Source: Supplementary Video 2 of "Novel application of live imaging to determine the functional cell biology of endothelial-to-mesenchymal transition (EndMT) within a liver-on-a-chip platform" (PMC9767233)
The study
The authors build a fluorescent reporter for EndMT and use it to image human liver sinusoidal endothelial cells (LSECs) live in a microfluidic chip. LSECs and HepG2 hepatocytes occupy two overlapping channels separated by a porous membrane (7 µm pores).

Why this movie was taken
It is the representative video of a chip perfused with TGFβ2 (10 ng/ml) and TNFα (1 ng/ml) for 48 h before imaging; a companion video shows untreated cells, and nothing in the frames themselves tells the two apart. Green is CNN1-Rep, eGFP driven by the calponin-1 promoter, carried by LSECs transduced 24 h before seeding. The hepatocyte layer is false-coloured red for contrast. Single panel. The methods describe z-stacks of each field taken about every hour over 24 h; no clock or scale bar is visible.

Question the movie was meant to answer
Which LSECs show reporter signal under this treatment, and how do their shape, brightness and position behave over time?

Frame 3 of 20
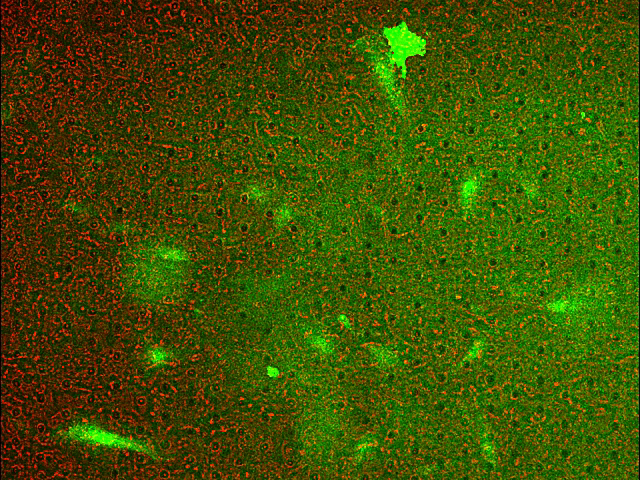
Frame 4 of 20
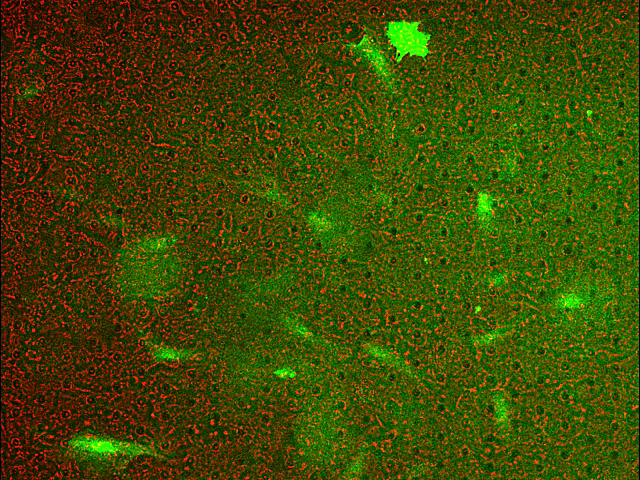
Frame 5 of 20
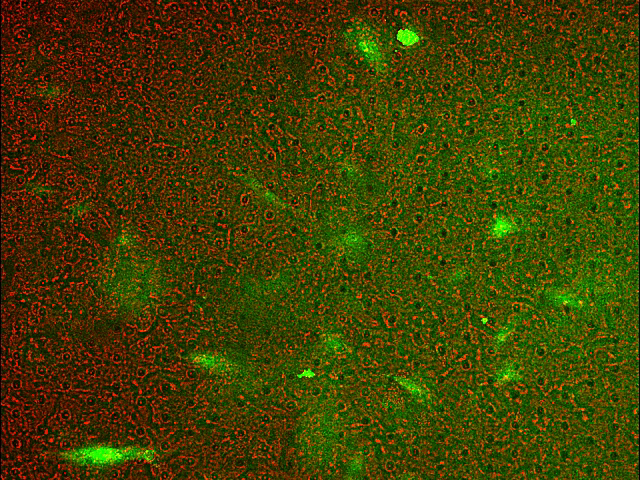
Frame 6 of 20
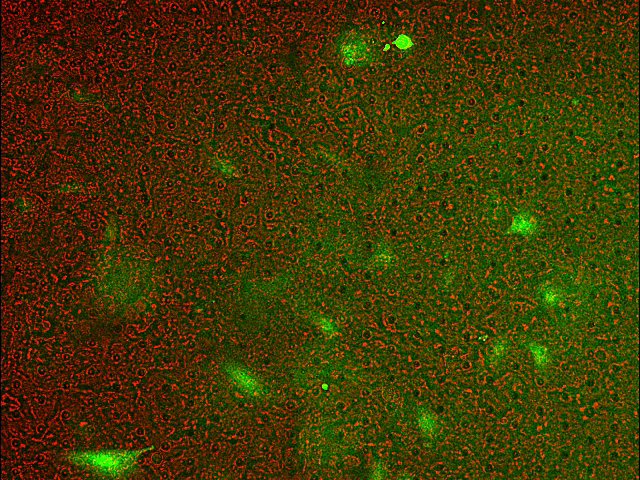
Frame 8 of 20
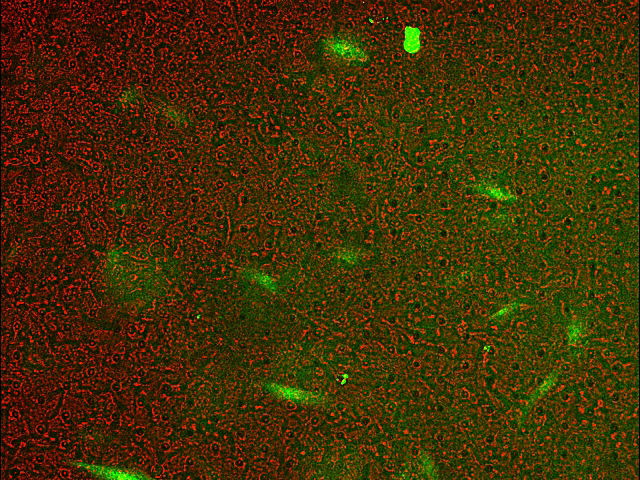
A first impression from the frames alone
LSECs shuttle back and forth along one oblique axis, with loosely grouped reversals. Seen: by-eye tracks suggest these cells use one axis (upper left to lower right) in both directions. The dividing cell's precursor goes up-left in frames 1-3, then down-right to frame 9. The right-of-centre spindle goes down-right to about frame 6, then mostly up-left. The centre spindle appears to go up-left from about frame 6 to 12, down-right to about 17, then up-left again. The faint LSEC seems to turn near frames 6-7, 9-10 and 15. Several turns cluster near frames 6-7 and 14-17, but the brightest cell's old neighbour goes up-left almost throughout. The notes treat the early down-right bias and the late up-left bias as separate events; a bidirectional nematic-like flow would link them. Known: elongated cells at high density can align nematically and move both ways along the shared axis. Inference: an unseen, mostly silent LSEC layer may set the axis and couple the turns. Perfusion or medium-exchange cycles are an alternative.

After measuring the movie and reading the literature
Spindle liver vessel cells double back independently
In one liver-on-a-chip movie, four spindle-shaped vessel-lining cells in the middle of the field crawl along roughly one slanted axis and double back, each mostly in its own time; such back-and-forth motion is already known for crowded elongated cells, including vessel cells.

Tests that could not be run come first. There is no nuclear label, pump log or stopped-flow movie, and the untreated movie has too few cells. Neither an unseen layer nor a treatment effect can therefore be tested here.

The named cells do double back. With pores fixed to about 2 px and steps of about 20 px, 4 of 4 named cells turn, nine times in all; nine of nine turns exceed 90 degrees and six of nine exceed 135. They were picked for turning: half of the 16 longer tracks reverse and half do not. One turn, at frames 12-13, could hide a swap, but brightness argues against it. Reversals are no more frequent than in a persistent random walk (17 against 13.1 +/- 3.1), though the reversing paths are straighter than that walk (p=0.001).

The shared axis is regional and modest. Ten centre-band tracks line up at 38 degrees with no preferred direction (order 0.51, polar 0.12), and this survives correction for choosing the region afterwards (p=0.008). It leans on the named cells: without them p=0.03, and without the daughter too p=0.12. Over the whole field p=0.08. Neighbours within 80 px share an axis but not a direction, and cells step along their own long axis.

The grouped timing is not supported. Six of 17 reversals fall in the claimed windows, where chance gives 6.1. Eight centre tracks show no common timing, in a test that usually finds a 25% shared component; for the four named cells alone the test is weak. One pair of six correlates (r=0.79), mainly early. Lack of common timing also argues against perfusion pulses.

The simplest account is that spindle-shaped LSECs crawl along locally shared axes and turn back independently. Crowding as the cause is inference, helped by Fig. 3D. In the paper's RFP movie neighbours also share an axis, but with some common direction, so two-way motion there is less clean.

The source paper draws such tracks in Fig. 4C, for another chip, and reports distance, displacement and velocity only. PMC9120158, opened, already describes endothelial cells that reverse along an axis; PMC11923915 describes the same in neural progenitors. What is left is a small case in LSECs on a porous membrane.

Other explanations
1. Persistent random walk with no shared axis: about 0.12. Fits the reversal number (17 vs 13.1 +/- 3.1) and the weak axis without named cells; does not fit straight retraced paths or the local axis.
2. Turns coupled through an unseen layer: about 0.1. Not seen across 8 centre tracks. For the four named cells r=0.19, p=0.10, and that test finds a 25% shared component only 43% of the time (93% at 50%). One of six pairs is correlated (r=0.79, first of 19 shifts; 0.94 early, 0.40 later).
3. Identity swaps: about 0.1 for any one turn; brightness argues against it at frames 12-13.
4. Contact-triggered turns: about 0.1. Nearest visible neighbour 75 px at turns vs 71 px otherwise, p=0.75; unlabelled neighbours cannot be seen, so this is weak evidence.
5. Perfusion or medium exchange: about 0.03. Expected common direction and timing are absent; no pump log is available.
6. Drift or focus: under 0.01.

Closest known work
Nearest: PMC9120158 (opened). HUVEC monolayers on microgrooves form antiparallel streams; cells "can spontaneously reverse their direction of motion without turning the cell body" and are modelled as nematic. On flat substrates, local domains of aligned motion reminiscent of nematic domains. Same: endothelial, two-way along an axis, reversing. Different: grooves or flow set the axis; HUVEC; no cytokines, porous membrane or hepatocytes.
PMC11923915 (opened): dense neural progenitors move back and forth with stochastic reversals about every 1-2 h. Different cell type, faster.
PMC9767233 (source, opened): tracks drawn, reversals not described.
PMC8745078 (search hit only): endothelial cells as persistent random walkers.
Left as new: the same kind of motion in a few LSECs on a porous chip membrane.

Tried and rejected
Drift; identity swap; one field-wide axis (p=0.08); excess of reversals (no); clustered turns (p=0.60); common timing, with injected positives; contact-triggered turns (p=0.75); axis without the named cells (p=0.03, and 0.12 without the daughter); correction for choosing the region afterwards (p=0.008, survives); reversal without body turning (not shown). Could not be run: constitutive nuclear tracking, pump log, rotated or stopped flow, a well-populated untreated movie.

